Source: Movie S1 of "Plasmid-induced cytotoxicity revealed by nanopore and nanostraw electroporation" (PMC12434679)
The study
The authors deliver GFP plasmids into clonal beta cells (INS-1 832/13, rat insulinoma) by applying mild electrical pulses through nanopore or nanostraw membranes, compare substrates, and follow the cells for about two days afterwards.

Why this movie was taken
It is the untreated control for movies of electroporated cells. Cells were seeded in a 24-well plate at 7300 cells/cm2, left 45 min to settle, then imaged in the incubator by label-free phase holographic microscopy, one image every 20 min for 50 h (151 frames). There is no fluorescent marker. One field is shown as a tilted 3D surface; colour codes the height scale printed at left, from -1.7 µm (pale yellow-orange) through dark red to 28.2 µm (white). The printed ruler spans 200 µm. The stage moves between wells between images, which can shift anything not attached.

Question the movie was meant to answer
How do untreated cells behave on the culture surface over 50 h, in attachment, spreading, division, position and number?

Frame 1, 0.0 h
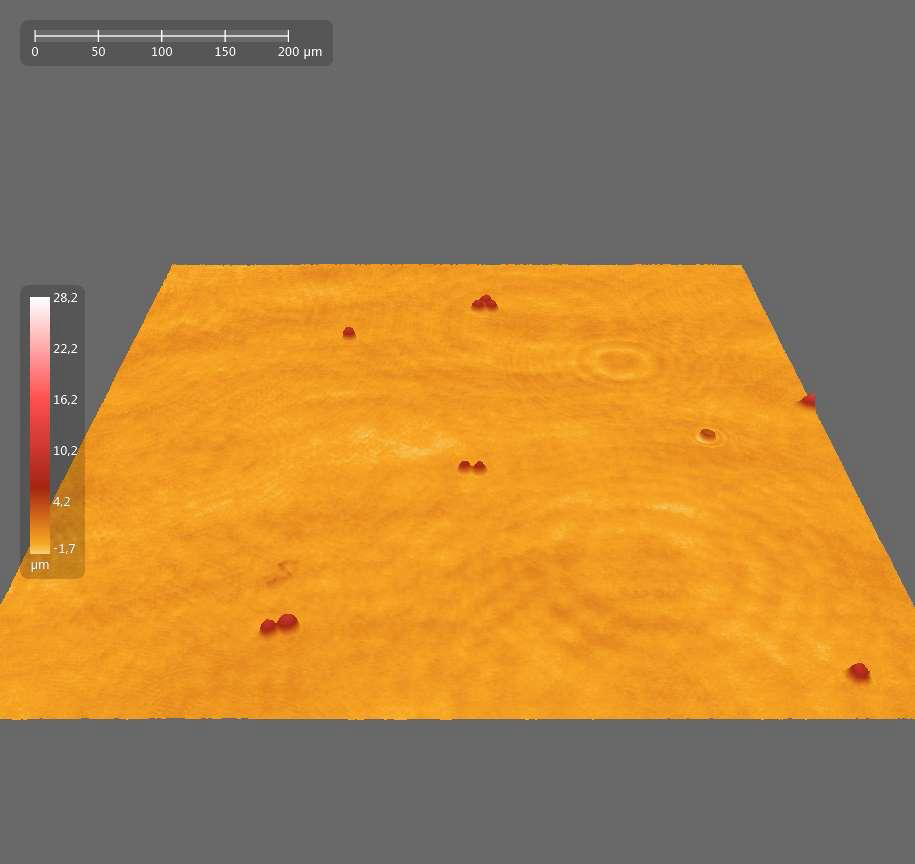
INS-1 832/13 cells are rat insulinoma beta cells that secrete insulin in response to glucose and grow as an adherent, cluster-forming line. Detaching and seeding them breaks most of their contacts with substrate and neighbours, so cortical actomyosin pulls each cell into a ball. From other work, integrins are expected to bind serum or secreted matrix proteins on the plastic, actin-driven protrusions then flatten the cell, and cadherins hold neighbours together. Division should follow, with a population doubling usually taking a day or more. If this is the untreated well, it asks how much of that happens without electroporation. The frames do not name the condition, and the movie's place and format in the series fit a nanopore-treated well at least as well, so treating it as the baseline is provisional.

At the start, the cells are still rounded. About ten compact domes, mostly reading roughly 5 to 10 µm high, stand on bare substrate with no visible lamellae or processes. Height here is computed from optical phase delay, so it also reflects how dense the cell is. Several cells sit in pairs and one group of three; these could be incompletely dissociated clumps, cells that met while settling, or recent sisters, and one frame cannot separate these. Nor can it show who is attached: a rounded cell may be loosely held. The small ringed object is probably out of focus, perhaps a floating cell or debris.

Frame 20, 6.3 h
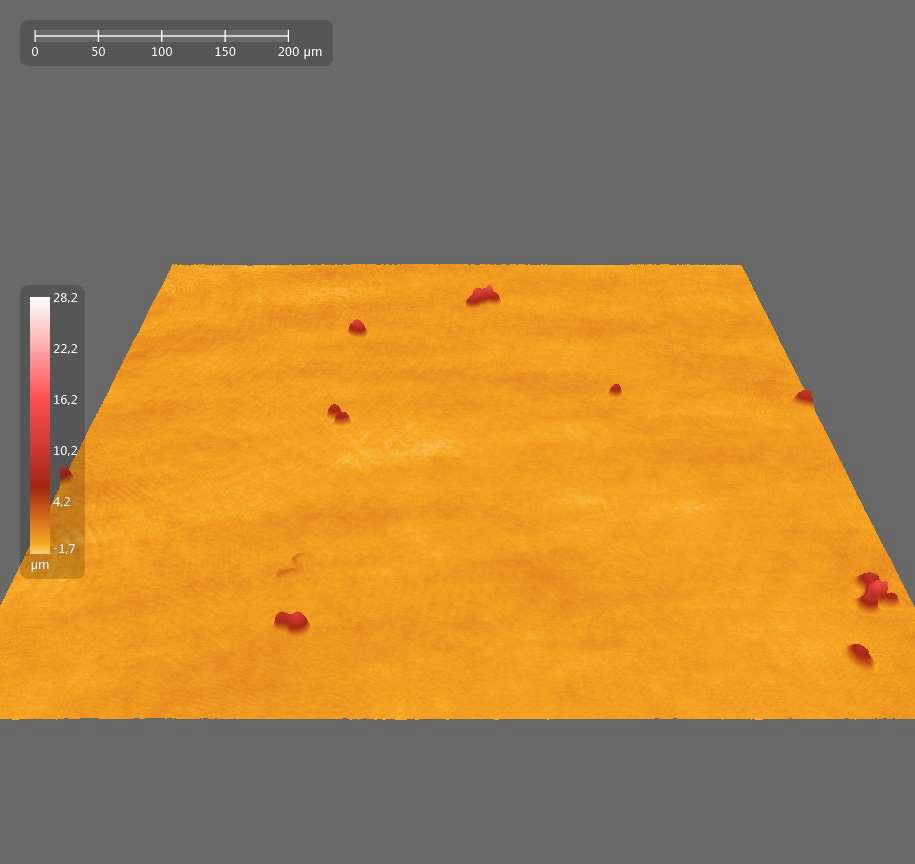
The cells are sorting into anchored and loose ones, and loose cells are already being caught by settled ones. The central pair was never firmly attached: it is gone within 20 min, and singles appear and vanish up to 2.3 h and again at 5.0 to 5.3 h, jumps best explained by stage-driven fluid carrying unattached cells.

Three groups grow by capture. The rear trio gains a fourth body between 1.0 and 2.0 h. The rear-left single becomes two-lobed at 2.0 h, as its optical volume rises by more than half in one step, then packs into one taller dome by 3.7 h that looks single. In the middle a body lands at 1.7 h and a second joins it at 2.3 h. This pair turns, stacks into one tall dome at 4.7 h and reopens at 5.0 h. Cadherin contacts and cortical tension probably drive such packing.

The front pair swivels from 3.3 h without separating, so its cell-cell bond outlasts its changing grip on the plastic. The right-hand single holds its place from 1.3 h, consistent with integrin adhesions maturing. A clump of about four cells appears near the front single at 6.3 h, too suddenly for division, so it drifted in. No division is evident, and the rising count reflects arrivals.

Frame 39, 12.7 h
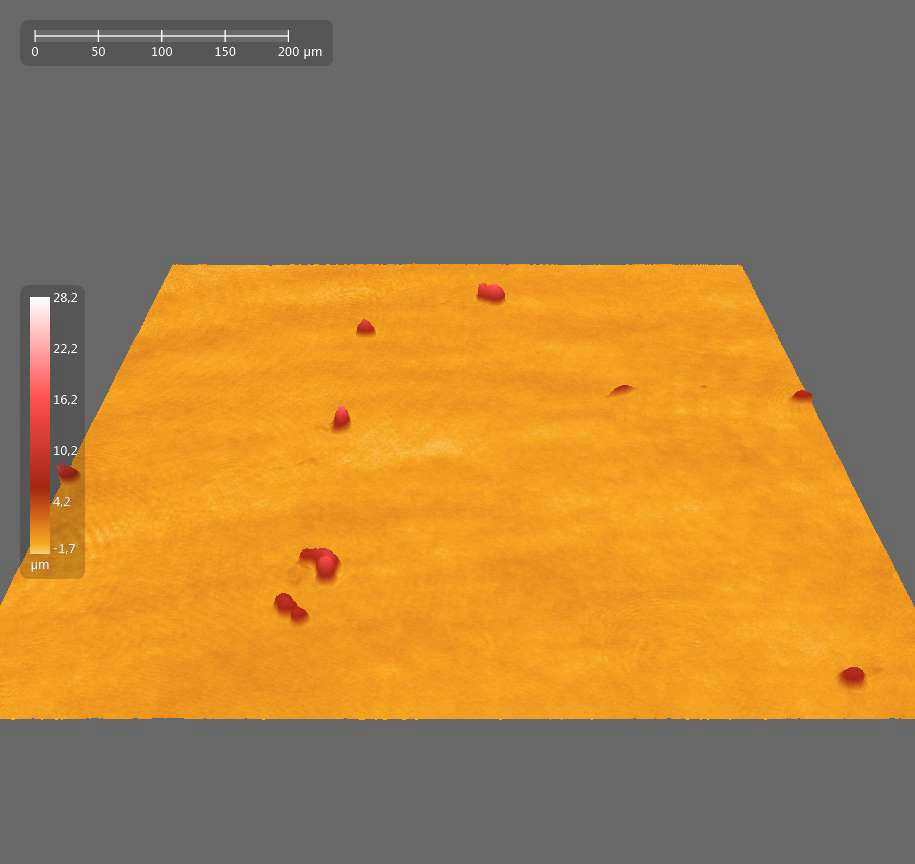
Anchorage and cell-cell adhesion are progressing at different rates, and drifting cells are still being captured. The right-hand single has begun to spread: between 6.3 and 8.3 h it drops from a dome to a low, tapered shape and keeps that form and place through 12.7 h, as expected when integrin adhesions hold and actin protrusion flattens a cell. The other cells mostly stay domed.

The four-cell clump had not settled near the front single. By 6.7 h it is gone, and a similar clump sits across the field near the front pair, probably the same one carried by fluid. It then stays in that area, reshaping repeatedly, and between 11.7 and 12.7 h it closes on the pair; active crawling or drift could do this.

The middle pair becomes a trio at 8.0 h, when a third body appears and the group's optical volume rises by about 70% in one 20 min step, so it was caught rather than born there. The three then cycle between open chains and single tall domes at 8.7, 10.3 and 12.7 h, probably as cadherin contacts and cortical tension draw cells partly over one another. The front single has rounded again, weakening the suggestion that it was spreading. No division is evident.

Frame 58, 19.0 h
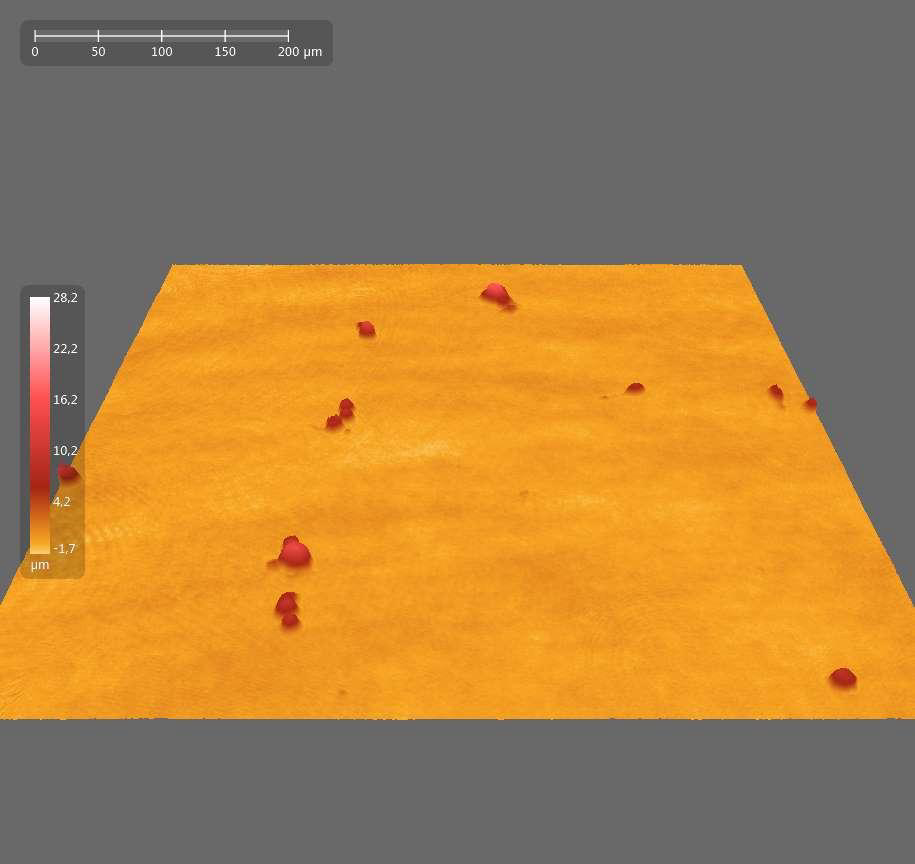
Cell-cell contacts are now being remodelled while anchored cells begin to extend and crawl. The middle trio's tall mound opens by 13.7 h into a short chain of three bodies that persists to 19.0 h. Three bodies were already there from 8.0 h and their optical volume does not step, so the 12.7 h peak was stacking and calls for no division.

The front pair is a better place to suspect one. Its larger member becomes two-lobed, hinted at 11.7 h and clear from 13.3 h, while no newcomer is seen and the group's volume hardly changes. A doublet present since seeding would unpack in the same way.

At the right margin, an elongated cell resolves into two bodies that separate from about 17 h. No rounding precedes this, so two cells parting, or one entering from outside, is as plausible as division.

The clump keeps reshaping beside the front pair, briefly showing an outlying cell at 14.7 h and ending as a compact dome with a low foot, consistent with cohesion outweighing spreading. The rear mound also extends a low process. The spread single shortens into a dome beside a small remnant, probably a retracted tail, so its spreading was reversible.

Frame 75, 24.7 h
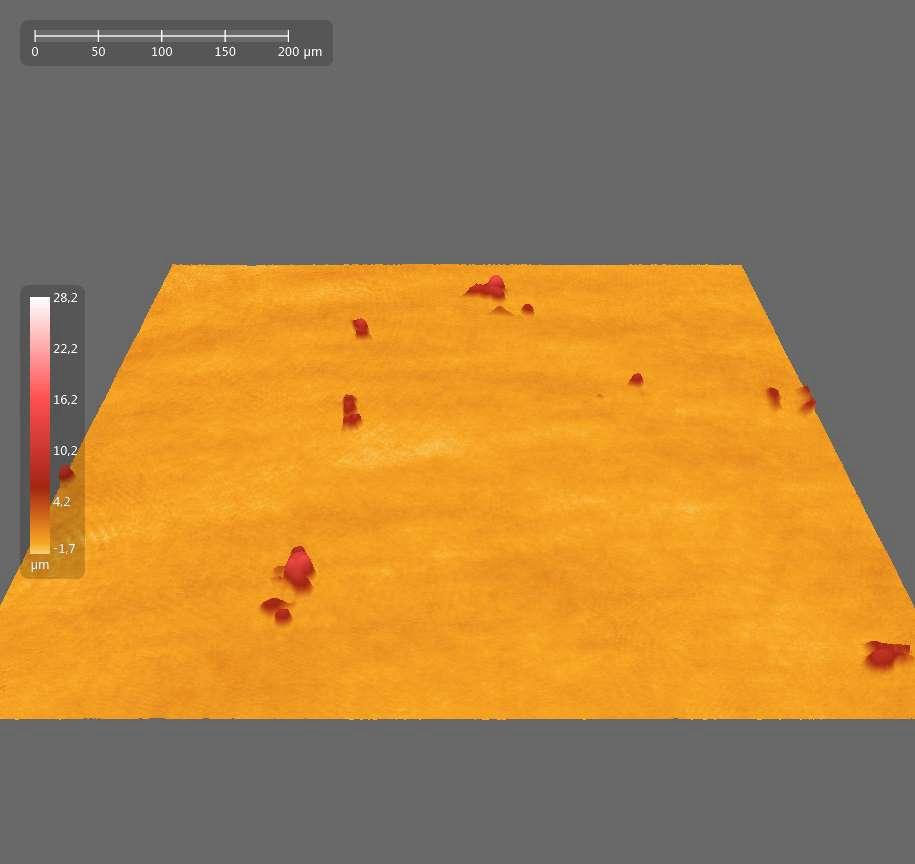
Cohesion is no longer winning everywhere: cells keep their clusters but can also leave them, and drifting cells still land. The low foot of the rear mound comes away as two small bodies by 19.7 to 20.0 h; from 22 h one is a dome and the other a thin, flat patch, so these are probably two cells. At 20.0 h a body appears on the far side of the mound and the group's optical volume jumps by about a quarter, as expected for a newcomer, perhaps from beyond the margin. The mound then lengthens and sends out a broad low extension.

One cell changes partners. The front group stretches into a chain of three toward the clump by 21.3 h; at 21.7 h the leading body is the clump's foot and only two stay behind, and the volume lost by one group roughly matches that gained by the other. Crawling with a stronger contact at the clump would do this.

The middle chain opens into separate dots by 22 h, then packs again without dispersing. The front single lies further out from 21.3 h, then shifts gradually, and is joined at 24.0 h by a body that lands on it and by 24.7 h by a low, broad one, probably newcomers. No division is clearly resolved.

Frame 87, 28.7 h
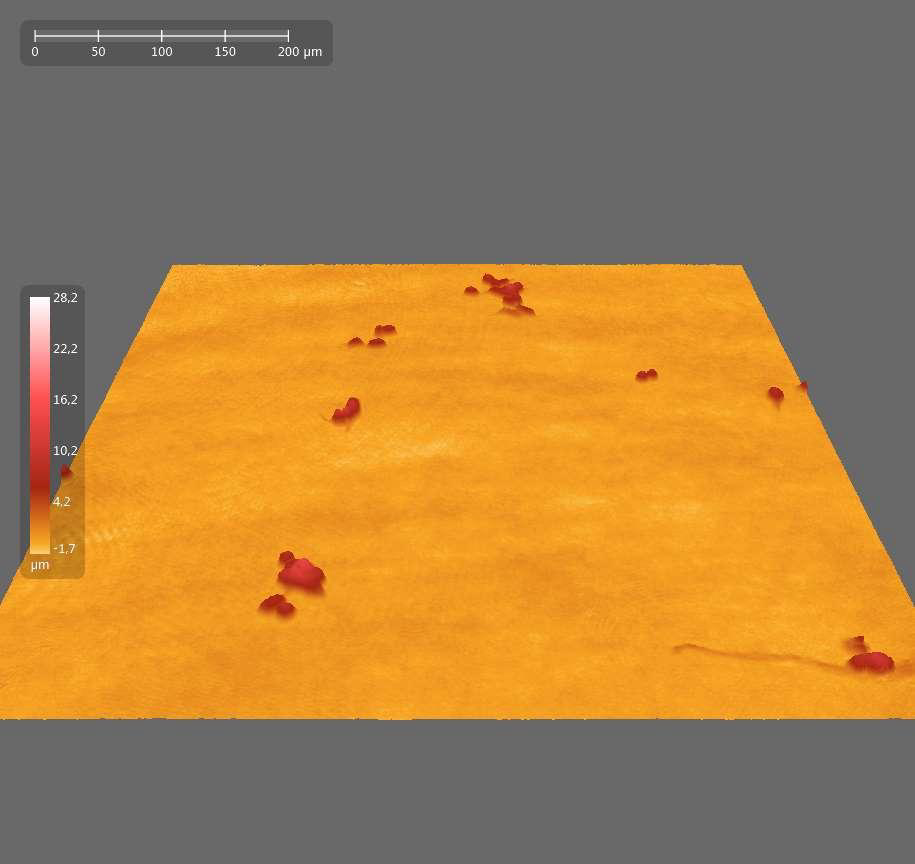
Proliferation is now credible, because bodies double where nothing arrives. The once-spread single stays one isolated dome through 28.0 h, stands taller and narrower at 28.3 h and is two equal touching bodies at 28.7 h. Its optical volume climbs gradually by about a third over the previous three hours and does not jump when the second body appears, so a landing is unlikely and division is the best explanation; in other cells, phase volume rises before mitosis (PMC4160194).

The rear-left body, two cells since 2.0 h, alternates between compact and two-lobed until 26.7 h, then opens into three bodies by 28.0 h and four at 28.7 h. Its volume has risen smoothly to nearly twice its two-cell value, so both cells have probably divided, although the moments of division are hidden by stacking.

The rear mound lowers and loosens from 27.3 h; its cells reach the separated material in front while one stands apart, so cells are crawling and exchanging contacts rather than simply dispersing. The front clump broadens with a dome at its edge but stays cohesive, and the nearby pair remains separate. The front newcomer and single resolve into several bodies, then partly rejoin. The long thread beside them appears too abruptly to be a cell process and is probably drifting fibre.

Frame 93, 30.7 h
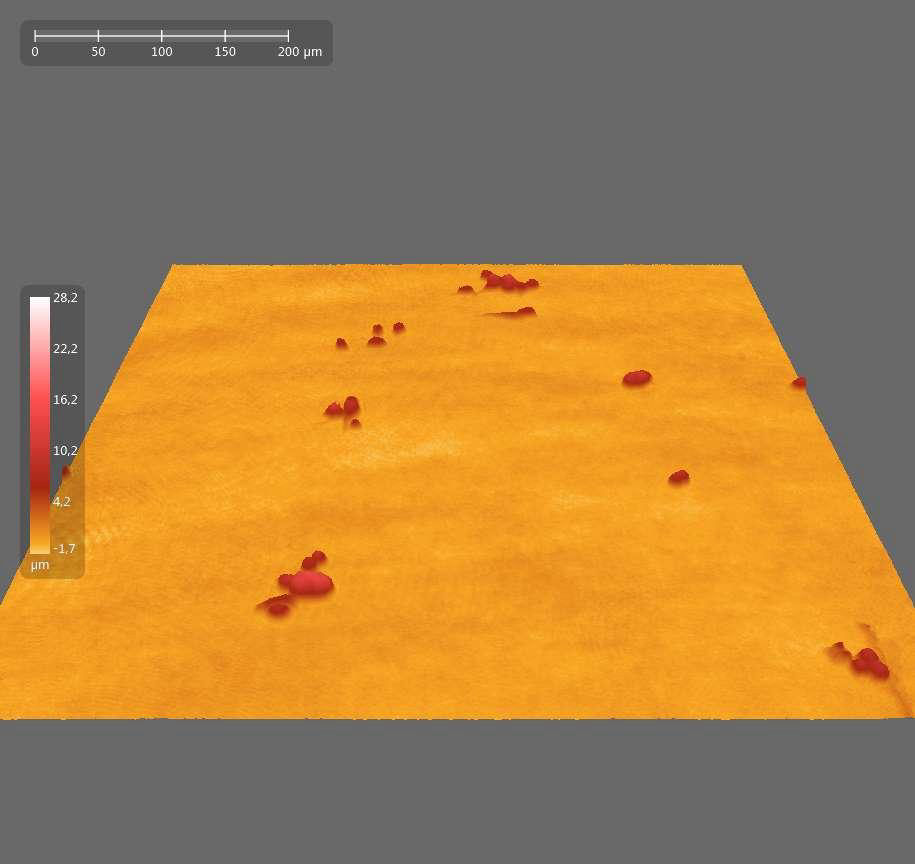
Capture now adds to division as a visible source of change, because some cells are still loose enough to be carried and can be caught by others. The once-spread single's two lobes close up at 29.0 h, then a clump lies beside it at 29.3 h, probably the bodies just lost from the right margin. By 29.7 h they touch, and by 30.7 h they form one smooth mound, as expected if cadherin contacts and cortical tension compact them. The mound's optical volume is about the sum of the two, with the clump bringing roughly three cells' worth, so this landing is separate from the doubling at 28.7 h and leaves that division reading standing.

A small body crosses the field in steps too long for likely beta-cell crawling and from 30.0 h stays beside the middle chain, probably captured by adhesion.

Anchored cells are rearranging too. The rear-left group opens gradually into four separate domes, favouring crawling apart. A low dome with a long, thin extension now lies clear of the rear mound: one spread cell with a tail, or the dome and flat patch seen there before. The front clump rises while cells shift round its edge, and one of the neighbouring pair flattens toward it.

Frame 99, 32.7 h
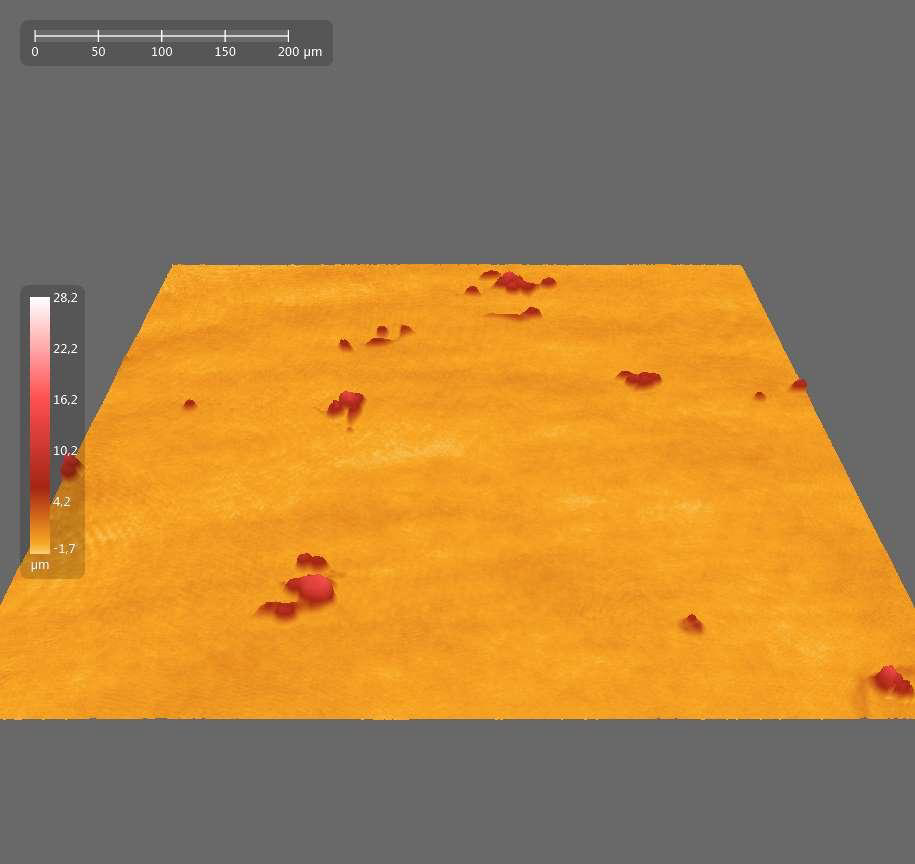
Cells are gaining and losing partners on two timescales: loose ones jump between frames, while anchored ones rearrange over hours. The lone body in the right half vanishes by 31.0 h as a similar one appears mid-field, reaches the middle chain by 31.3 h and seems absorbed into a taller mound by 31.7 h; probably it drifted, then was held by cell-cell adhesion. The small body I called captured beside that chain probably came loose, because after 32.0 h one like it moves off in large steps. The front-right outlier likewise disappears as a body appears well away from its group.

The smooth mound formed around the once-spread single reopens from 31.0 h into a row of at least three bodies by 32.0 h, so its compaction was reversible. The front clump rounds up while two cells behind it draw clear, and the pair in front stays low. Among the rear-left four, one flattens toward a neighbour, suggesting actin-driven spreading. No division is clearly resolved.

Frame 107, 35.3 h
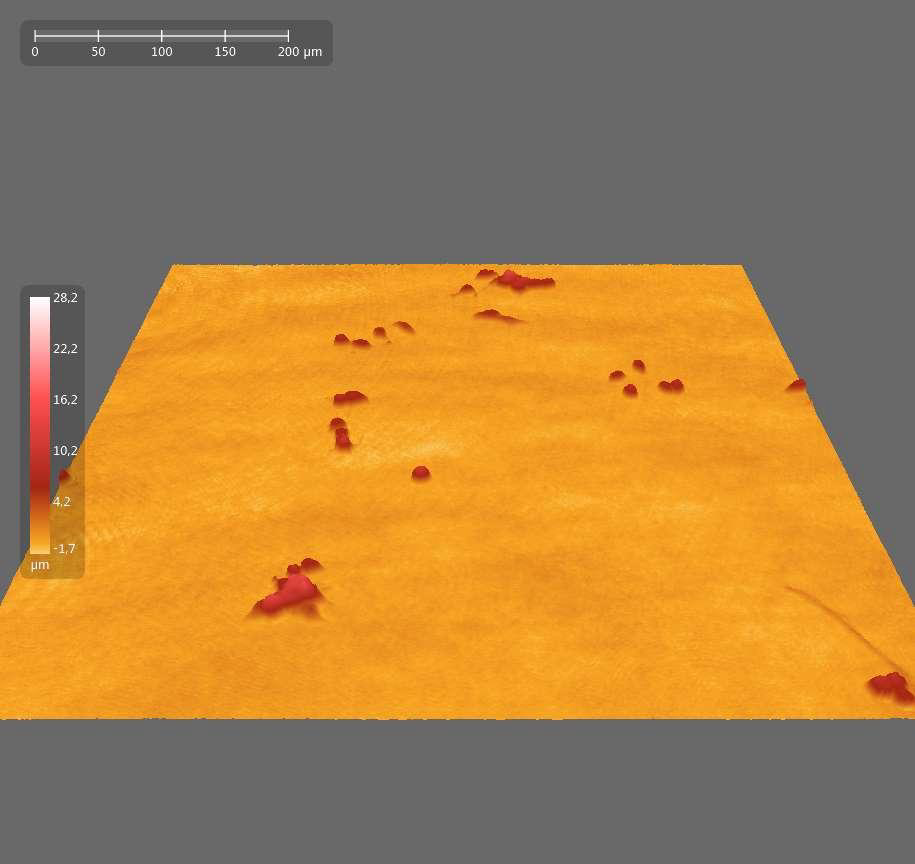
A low cell ahead of the rear mound goes through what looks like a division, while other groups open or close around it. It gathers into a tall dome at 33.7 h, stands as two equal, rounded domes at 34.0 h, and is low and spreading again by 34.7 h beside the older thin extension. Rounding, splitting and respreading within an hour fit mitosis, and the local optical volume does not step up as it would with a visitor.

Contact with neighbours is reversible even this late. The row around the once-spread single opens between 33.0 and 34.0 h, leaving three separate domes and a touching pair: five bodies, as expected from its two plus a captured three. That speed suits crawling, with actomyosin pulling against weak cadherin junctions. The middle mound stretches from 33.7 h and splits into two multicellular groups by 35.0 h.

The front clump does the opposite: its neighbours close in, and by 35.0 h the tall dome has settled into a lower, elongated mass. An outlier also rejoins the rear mound. Other rounded cells still jump across the field, showing they remain unattached.

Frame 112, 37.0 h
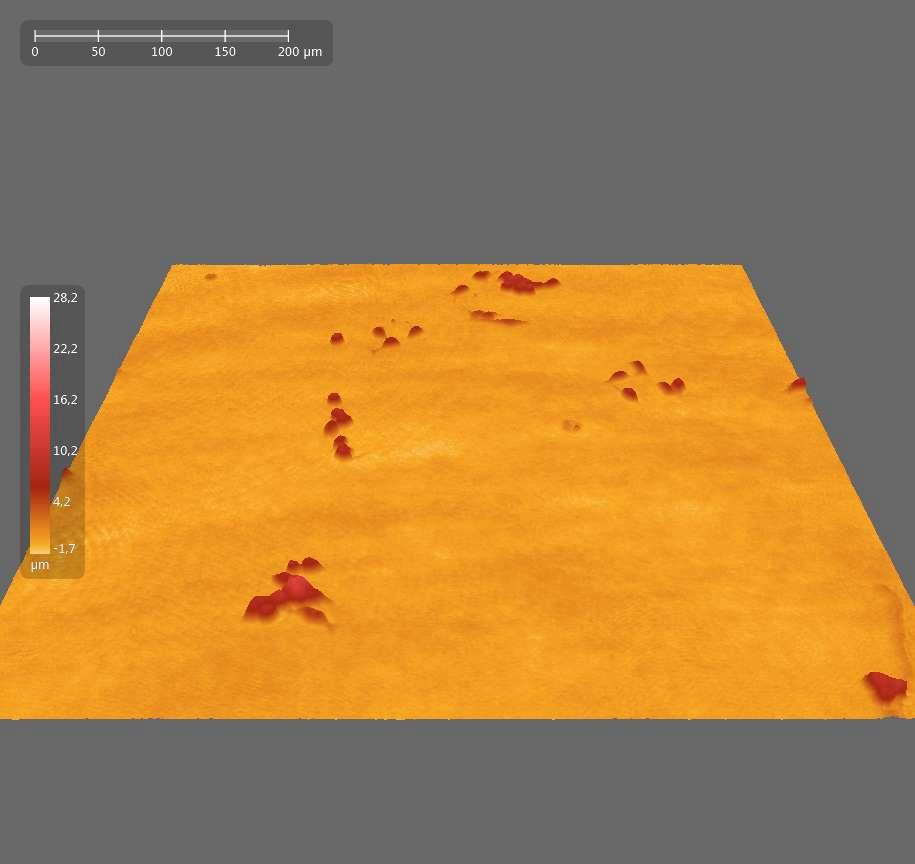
The middle chain gives a strong candidate for division while the anchored cells exchange partners by crawling. A rounded body with nearly twice the optical volume of the cell it leaves behind moves off the rear group by 36.3 h, and at 36.7 h two similar domes lie side by side in its place. The chain's total volume does not change, so no newcomer is needed; rounding followed by two equal halves fits cytokinesis, with two stacked cells coming apart the main alternative. The same move closes the split between the groups, making an almost continuous row.

One rear-left cell leaves its neighbour, mostly between 35.7 and 36.0 h, and settles beside the next cell. It then trails a thin process back toward its old position, as expected if actin protrusion leads while actomyosin retracts the rear.

The front clump loosens as a low, tapered cell becomes distinct at its edge from 36.0 h and one lobe lowers, while the central dome stays tall. Ahead of the rear mound, the low bodies flatten further along the extension, favouring spreading. One round cell jumps and then vanishes by 36.0 h, so a loose population persists.

